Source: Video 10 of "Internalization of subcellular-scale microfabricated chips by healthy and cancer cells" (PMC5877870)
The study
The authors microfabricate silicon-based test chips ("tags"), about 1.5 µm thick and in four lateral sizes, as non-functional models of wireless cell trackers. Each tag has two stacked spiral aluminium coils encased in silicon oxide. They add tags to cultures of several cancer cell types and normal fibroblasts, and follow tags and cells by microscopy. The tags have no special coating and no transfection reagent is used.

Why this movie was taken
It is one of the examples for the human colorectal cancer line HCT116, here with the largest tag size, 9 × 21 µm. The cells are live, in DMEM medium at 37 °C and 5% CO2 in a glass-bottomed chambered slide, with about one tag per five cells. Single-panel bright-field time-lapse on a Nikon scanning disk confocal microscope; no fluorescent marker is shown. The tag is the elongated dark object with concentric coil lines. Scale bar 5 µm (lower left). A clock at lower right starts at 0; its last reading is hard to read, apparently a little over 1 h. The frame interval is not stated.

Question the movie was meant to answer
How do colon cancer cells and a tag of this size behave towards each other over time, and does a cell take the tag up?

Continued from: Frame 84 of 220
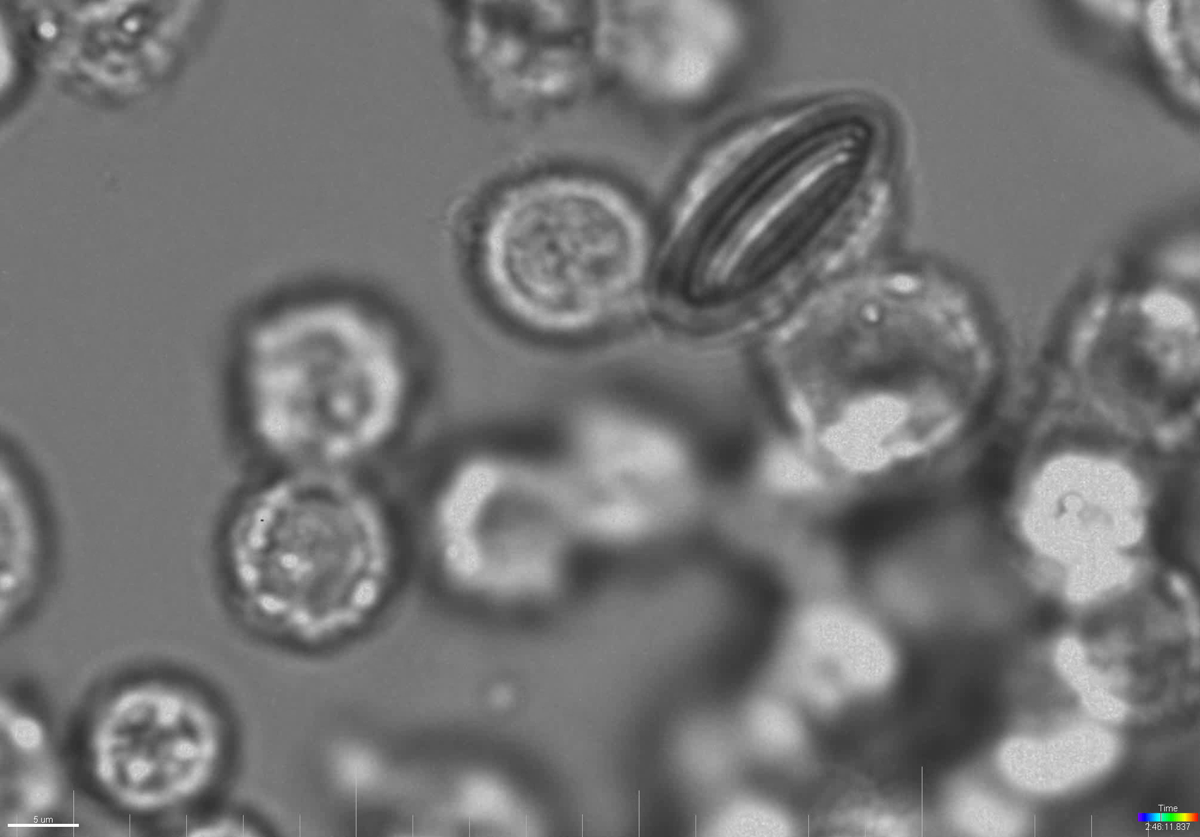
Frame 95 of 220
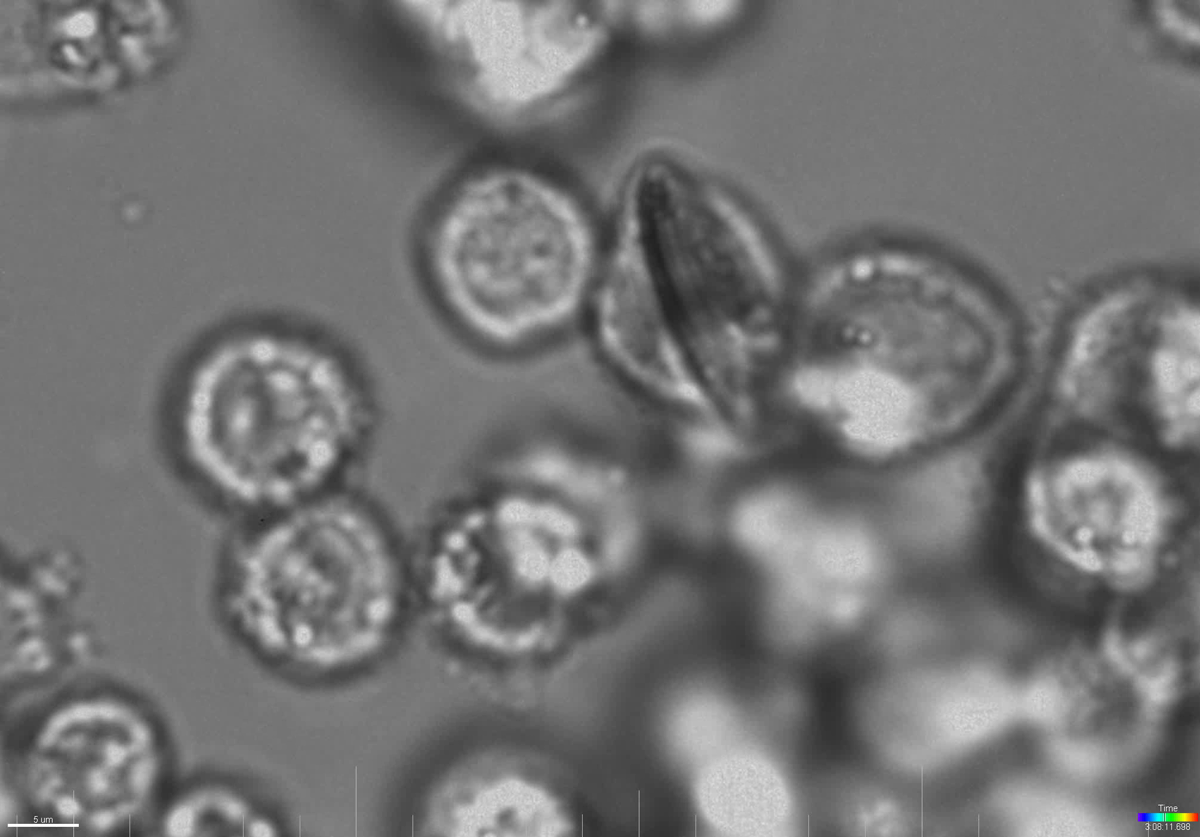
The tag-bearing HCT116 cell keeps turning its cargo, and the case for engulfment strengthens. From 2:46 to 3:08, host and tag swing together by roughly 60°, fastest in the first half. The tag also rolls about its long axis, its broad coils narrowing to a dark, steeply tilted band. Host cytoplasm now bulges on both sides of this band, which makes a cell simply pressed flat above or below the tag less likely. The stiff chip seems to hold the host in a lemon shape, with its surface drawn taut at the upper tip; the blurred lower tip leaves complete closure unproven.

Uneven cortical contraction probably turns the pair, aided by neighbours and loose attachment to the glass. The round neighbour loses contact briefly and regains it, while the larger cell stays against the host's other side, so it could be steering the rotation.

At the left, the pair holds despite a short-lived bleb at its junction. A knobbly cell nearby sharpens as it comes alongside, probably settling nearer the glass.

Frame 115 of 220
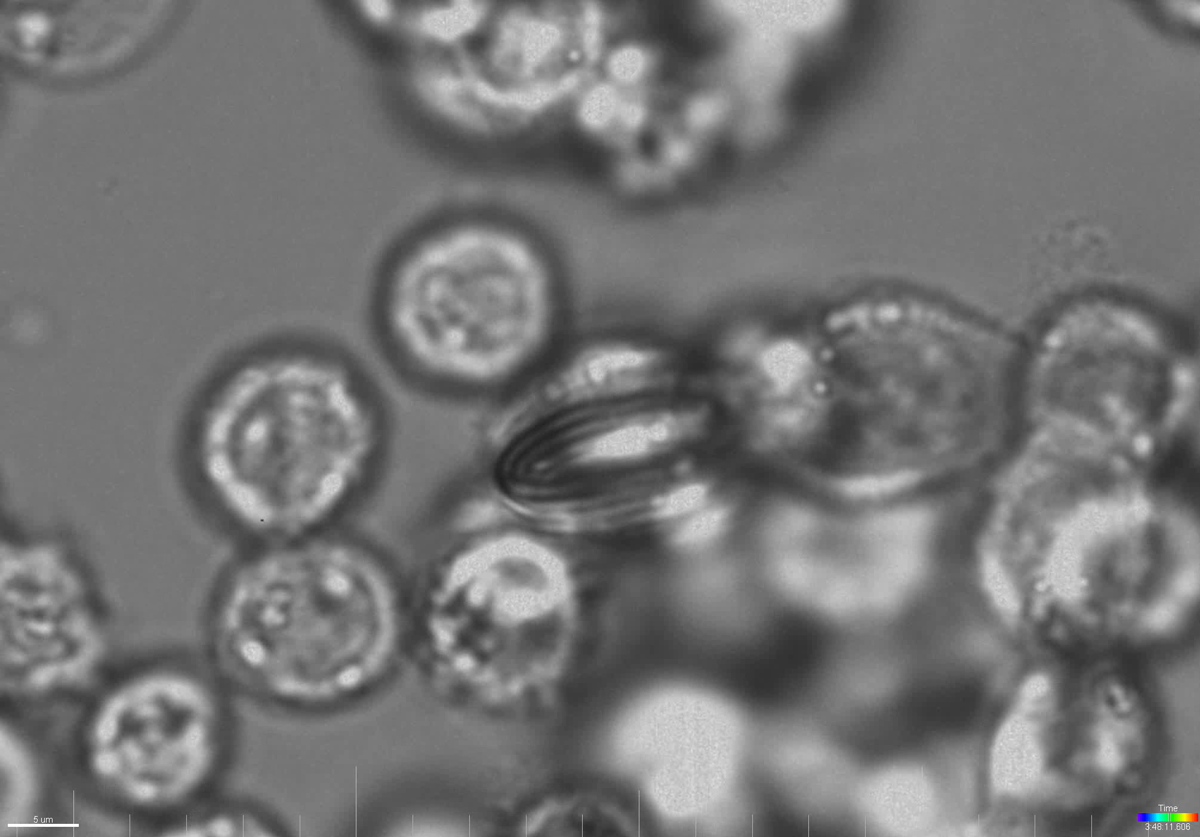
The tag-bearing HCT116 cell keeps its cargo through another large turn, so their association has now lasted about an hour. Between 3:08 and 3:48 host and tag swing together by roughly 90°, mostly in the first 20 minutes, then slow as the host lodges between the larger cell at one end and the bristly granular cell near the other. The larger cell stays in contact throughout, like a hinge, which supports its role in steering, whereas the round neighbour's contact is intermittent. Adhesion to the larger cell, cortical tension and crowding probably share the work.

The chip also rolls, bringing nested coil lines back into view, yet host cytoplasm still flanks both sides. This favours a tag carried inside or tightly wrapped. However, the tag's far end blurs into the junction with the larger cell, so membrane closure there remains unproven.

The pair at the left holds. Beyond the larger cell, a smooth curved rim widens over tens of minutes beside a bright cell, too slowly for an ordinary bleb; overlapping cells sliding past each other is likelier.

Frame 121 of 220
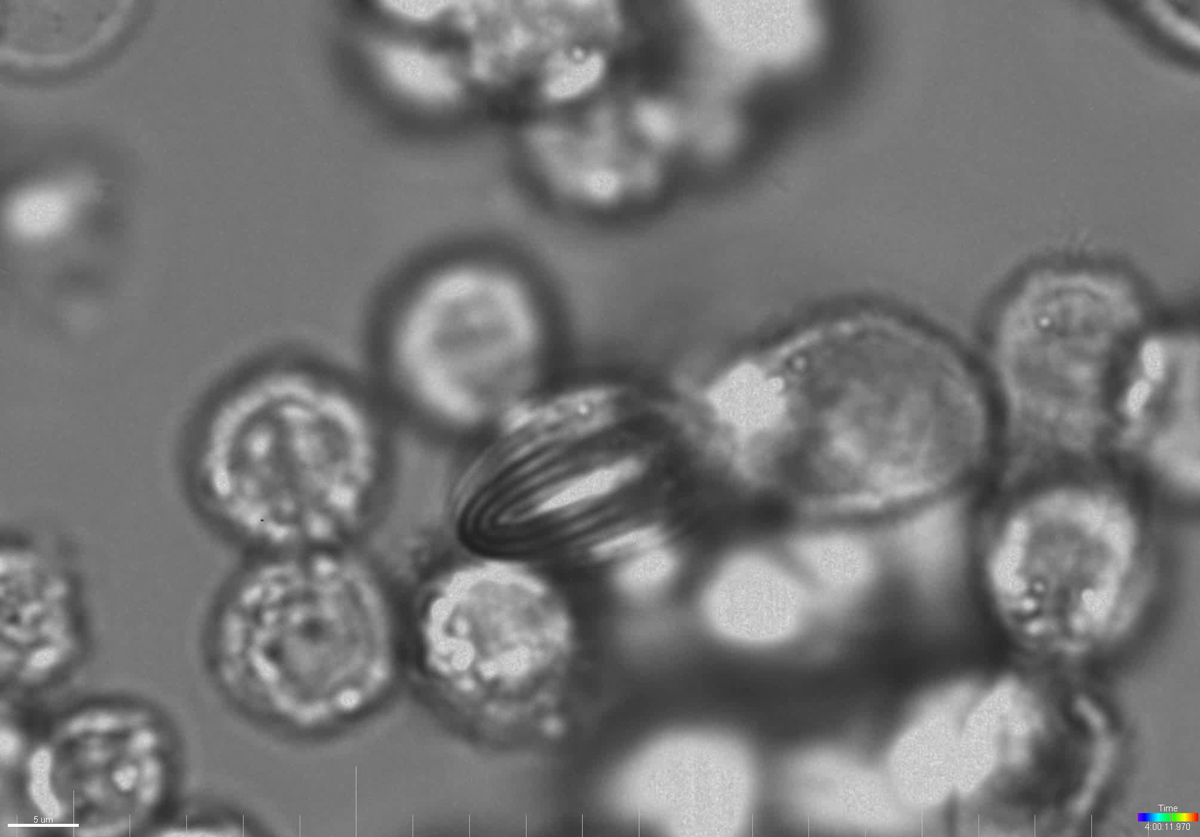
The tag-bearing HCT116 cell has nearly stopped turning its cargo. Over these 12 minutes (clock 4:00) the tag's long axis swings only about 5–10°, but the chip rolls further, spreading its nested coils into view, and its near end slides a few micrometres to press against the granular cell. Neighbours at both ends probably block the swing, while cortical tension or jostling can still roll the chip about its long axis. The host still bulges along the upper flank, with a thin rim reaching the near end, so capture persists. Where that end meets the granular cell, and at the blurred far end, complete closure cannot be judged.

The larger cell keeps touching the host as it draws in its pointed far tip and rounds up, probably by cortical contraction. The round neighbour defocuses as it moves against the host, suggesting it is displaced in depth.

Beyond the larger cell, the curved rim disappears, leaving one compact, rounded cell, which favours overlapping cells separating. The pair at the left holds.

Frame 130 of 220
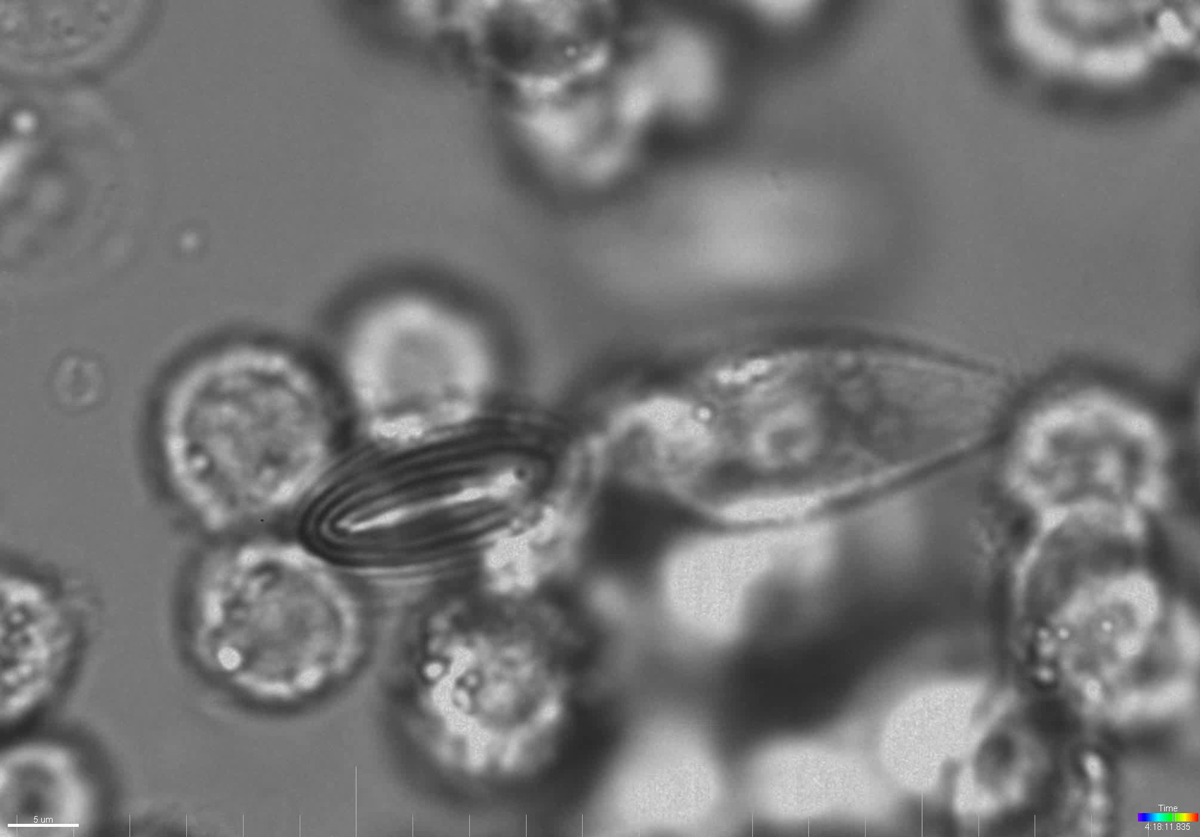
The larger HCT116 cell reverses its rounding and stretches out while the tag-bearing cell carries its cargo about 10 µm away, into the cleft beside the left pair. By 4:18 the larger cell is a thin-edged spindle about half as long again, its pointed tip touching a round cell beyond. This probably reflects actin-driven spreading on glass, so the earlier contraction was a passing phase. Its lengthening may push the tag along, but the host could also be pulling on it through their knobbly, drawn-out junction.

The tag turns only a little, supporting confinement by neighbours. The granular cell ends up farther away and the pair holds, while the round neighbour shifts along with the host.

The host's bulge on the upper flank thins, and granular material now shows mainly beside the far lower flank. Host cytoplasm may have flowed around or beneath the chip, though a neighbour could lie there too, and the nearly bare near end weakens my case for full enclosure. The sharp coils do not bear on this, since clear cytoplasm over the chip would hardly blur them. Carriage is clear; partial wrapping remains possible.

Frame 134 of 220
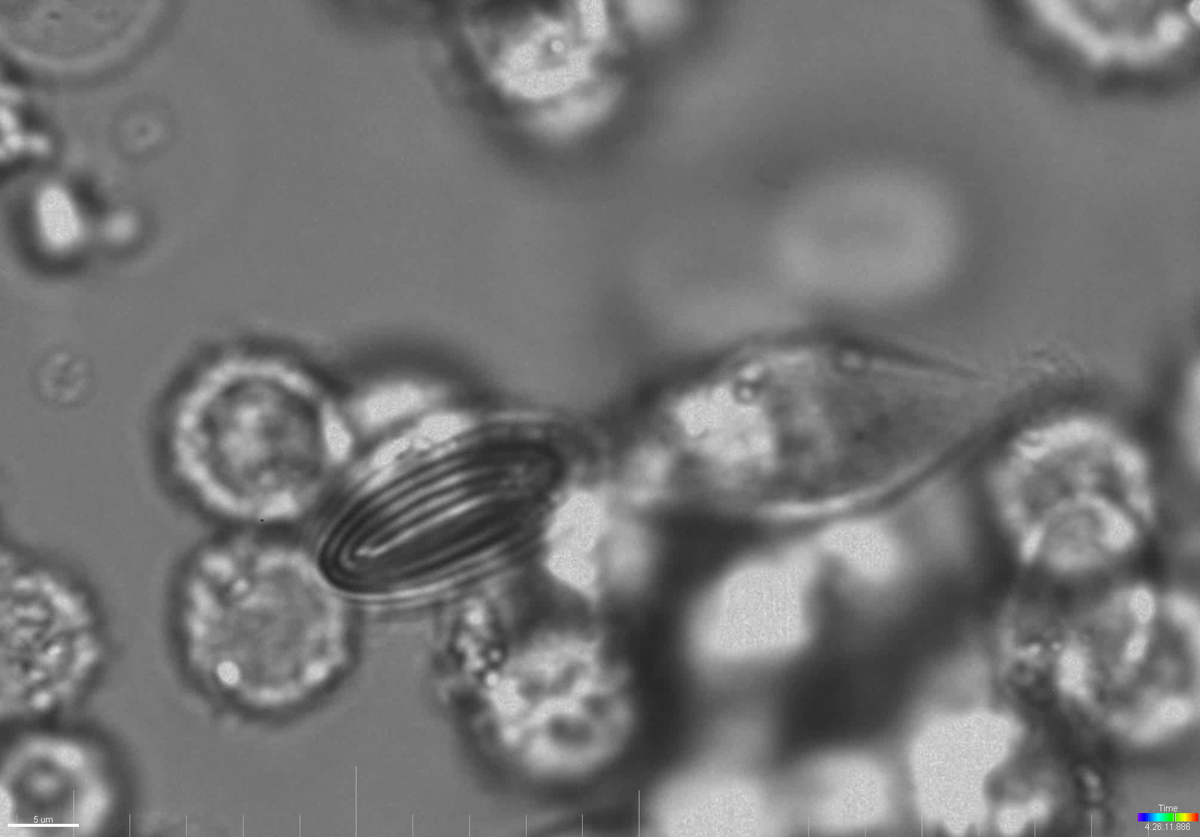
The tag-bearing HCT116 cell now holds its cargo in the cleft beside the left pair while its neighbours shift around it. Over eight minutes (clock 4:26) the chip rolls slightly, its central gap closing as the coils spread evenly, but it makes no new journey. A band with small beads widens along the upper flank, which fits host cytoplasm bulging there and modestly revives the case for wrapping. The round neighbour collapses to a crescent just outside this band within about two minutes, probably sliding over or under the host, and may brighten the band where they overlap. The bright material on the far lower flank gathers into a compact lobe beyond the far end. Squeezed host cytoplasm could do this, but its blurred, rounded shape also fits another cell at a different depth.

The larger cell draws back its host-facing end, thinning their junction, while its opposite tip frays into a fine fringe past the round cell, probably exploratory protrusions. With the tag no longer advancing, pushing by this cell remains unproven. The granular cell's beaded side stays beside the tag while a bright, rounded body that overlapped it slides out about 4 µm, so two cells are probably separating here. The left pair holds.

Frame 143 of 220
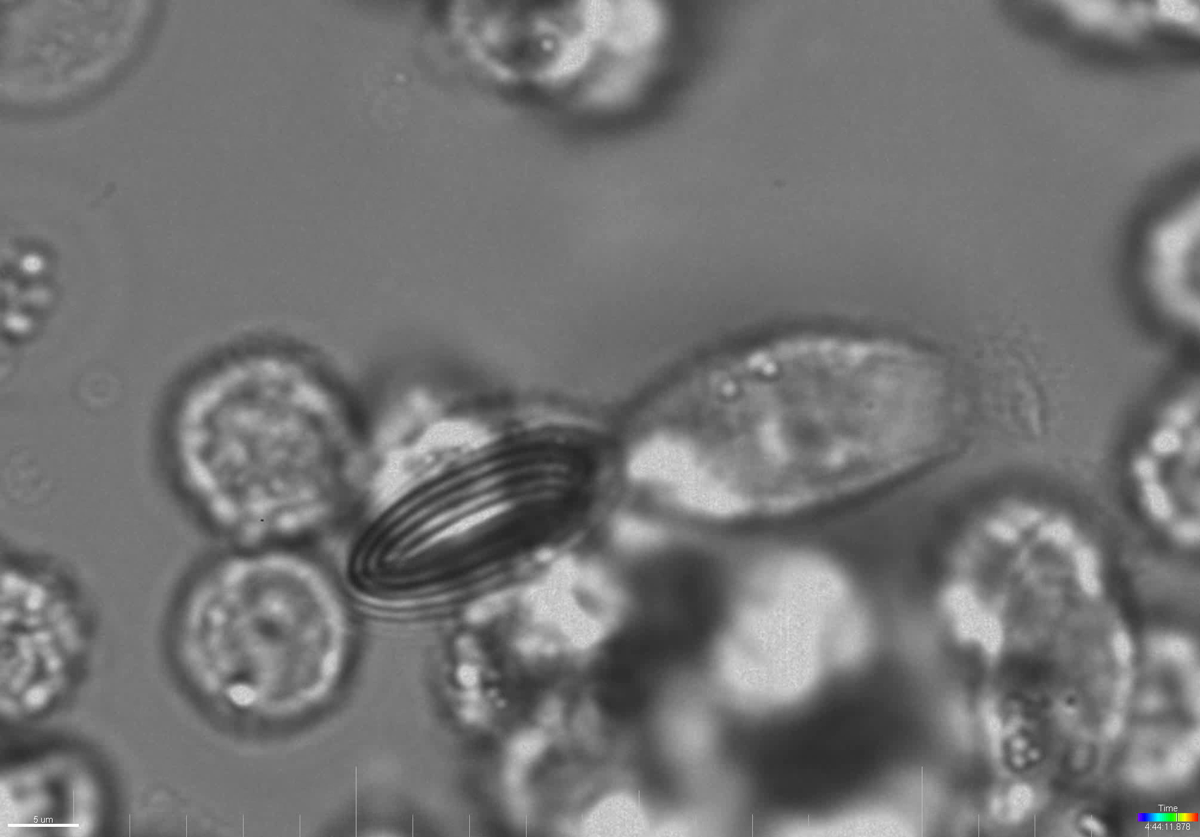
The larger HCT116 cell is settling from a stretched spindle into a flatter, blunt-ended shape beside the tag. By 4:44 its drawn-out tip has shortened, leaving a fine, ruffled fringe ahead, probably thin lamella or retraction fibres on the glass. Its bright, thick end shrinks while the body becomes clearer, consistent with flattening. The round cell beyond moves away from the tip and elongates against another cell.

The chip rolls enough to reopen its central gap and shifts only about 2 µm toward the larger cell, narrowing their separation. That is opposite to what pushing by this cell would produce, though jostling or pull through the junction could explain it.

The round neighbour briefly emerges further past the upper flank, then slips back and fades with defocus. The beaded band between it and the chip persists as it fades, so the band is probably the host's own cytoplasm and only its brightness came from the overlap. The lobe at the far lower flank becomes a rounded, granular body, almost certainly another cell. A thin rim follows the band toward the far end, but full enclosure remains unproven. The left pair holds.

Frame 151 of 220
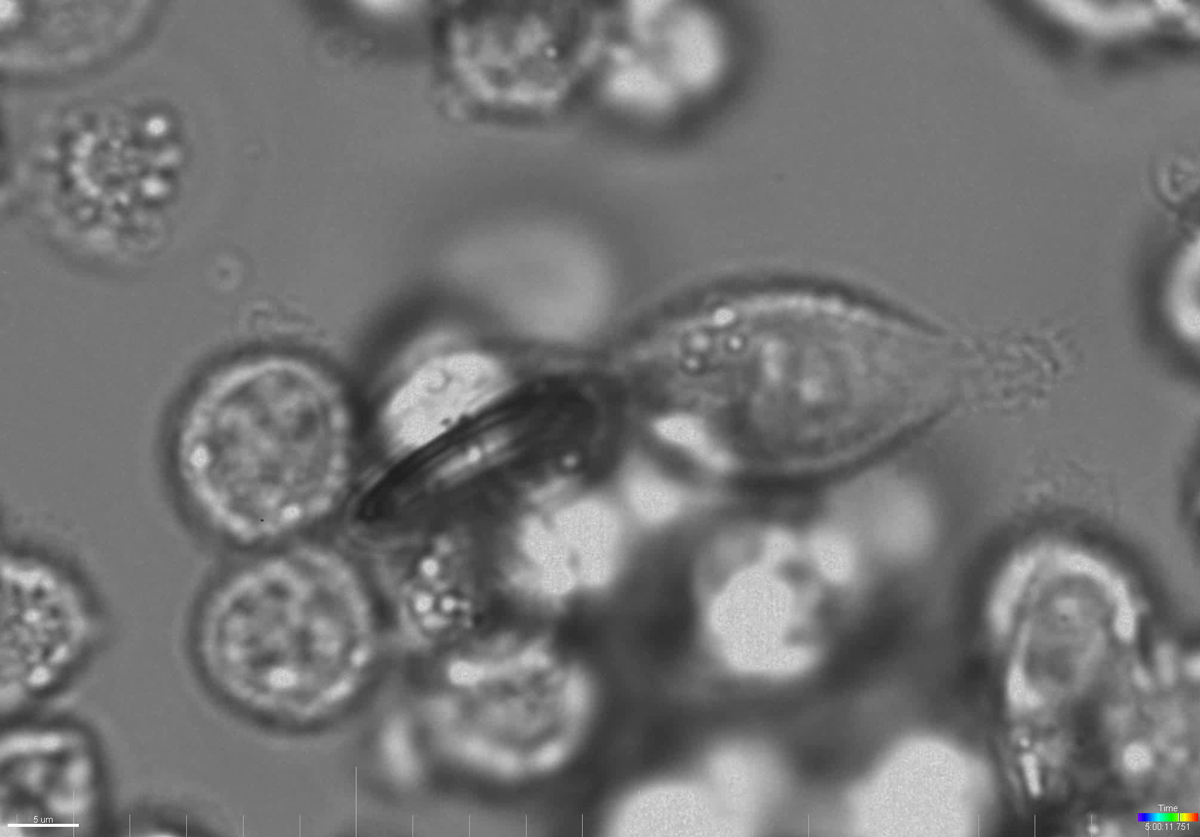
The larger HCT116 cell and the tag-bearing assembly now move as one mechanical unit. By 5:00 both have shifted about 3–4 µm the same way while the left pair's upper cell stays put, so they are probably coupled through the drawn-out junction at the tag's far end. Around 4:48 the neighbours clear enough to show a thin outline that rounds the far end and follows the lower flank with small granules, while a granular band lines the upper flank. This fits host membrane stretched over much of the chip; the near end still shows little beyond optical fringes.

The chip holds its tilt for most of the interval, then rolls steeply in the last few minutes, its open coils narrowing to a dark band. A bright, rounded patch appears on its upper flank as this happens. It may be the round neighbour overlying the host, or host cytoplasm thickening there, so crowding or cortical pulling could turn the chip.

The larger cell tapers again within about two minutes and extends a fine fringe, probably protrusions or retraction fibres, so its blunt shape was transient, not settling as I suggested. The left pair holds. A heavily beaded cell drifts in beyond it, possibly blebbing or dying.

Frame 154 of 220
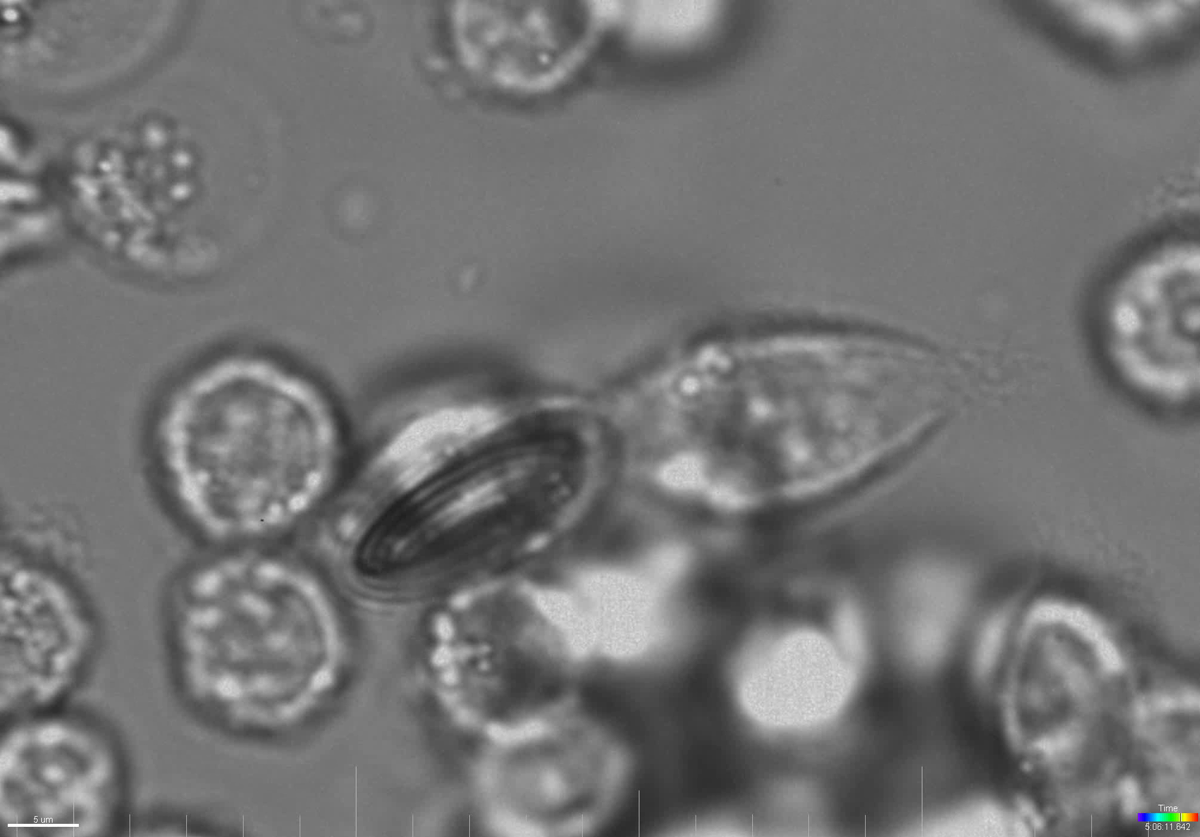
The tag-bearing HCT116 cell now gives its clearest sign of enclosure. Within two minutes the chip rolls back from its steep tilt, reopening its coils, and over six minutes (clock 5:06) a rim curves around the far end, along the lower flank with bright granules, and toward the near end. The separation between this rim and the coils at the far end fits a thin cytoplasmic layer stretched over the chip, so I now favour engulfment over partial wrapping. Edge fringes and overlap still prevent proof. The bright patch on the upper flank narrows to a strip along the chip as the chip reopens, so host cytoplasm bulging there contributes to its shape; a defocused cell above could still be what makes it so bright.

Host and larger cell again shift a few micrometres the same way, away from the left pair's upper cell, supporting mechanical coupling. The granular cell below clears into a rounded outline. The heavily beaded cell has a faint, wide rim beyond its off-centre granules, consistent with membrane ballooning in a dying cell, though defocus could contribute.

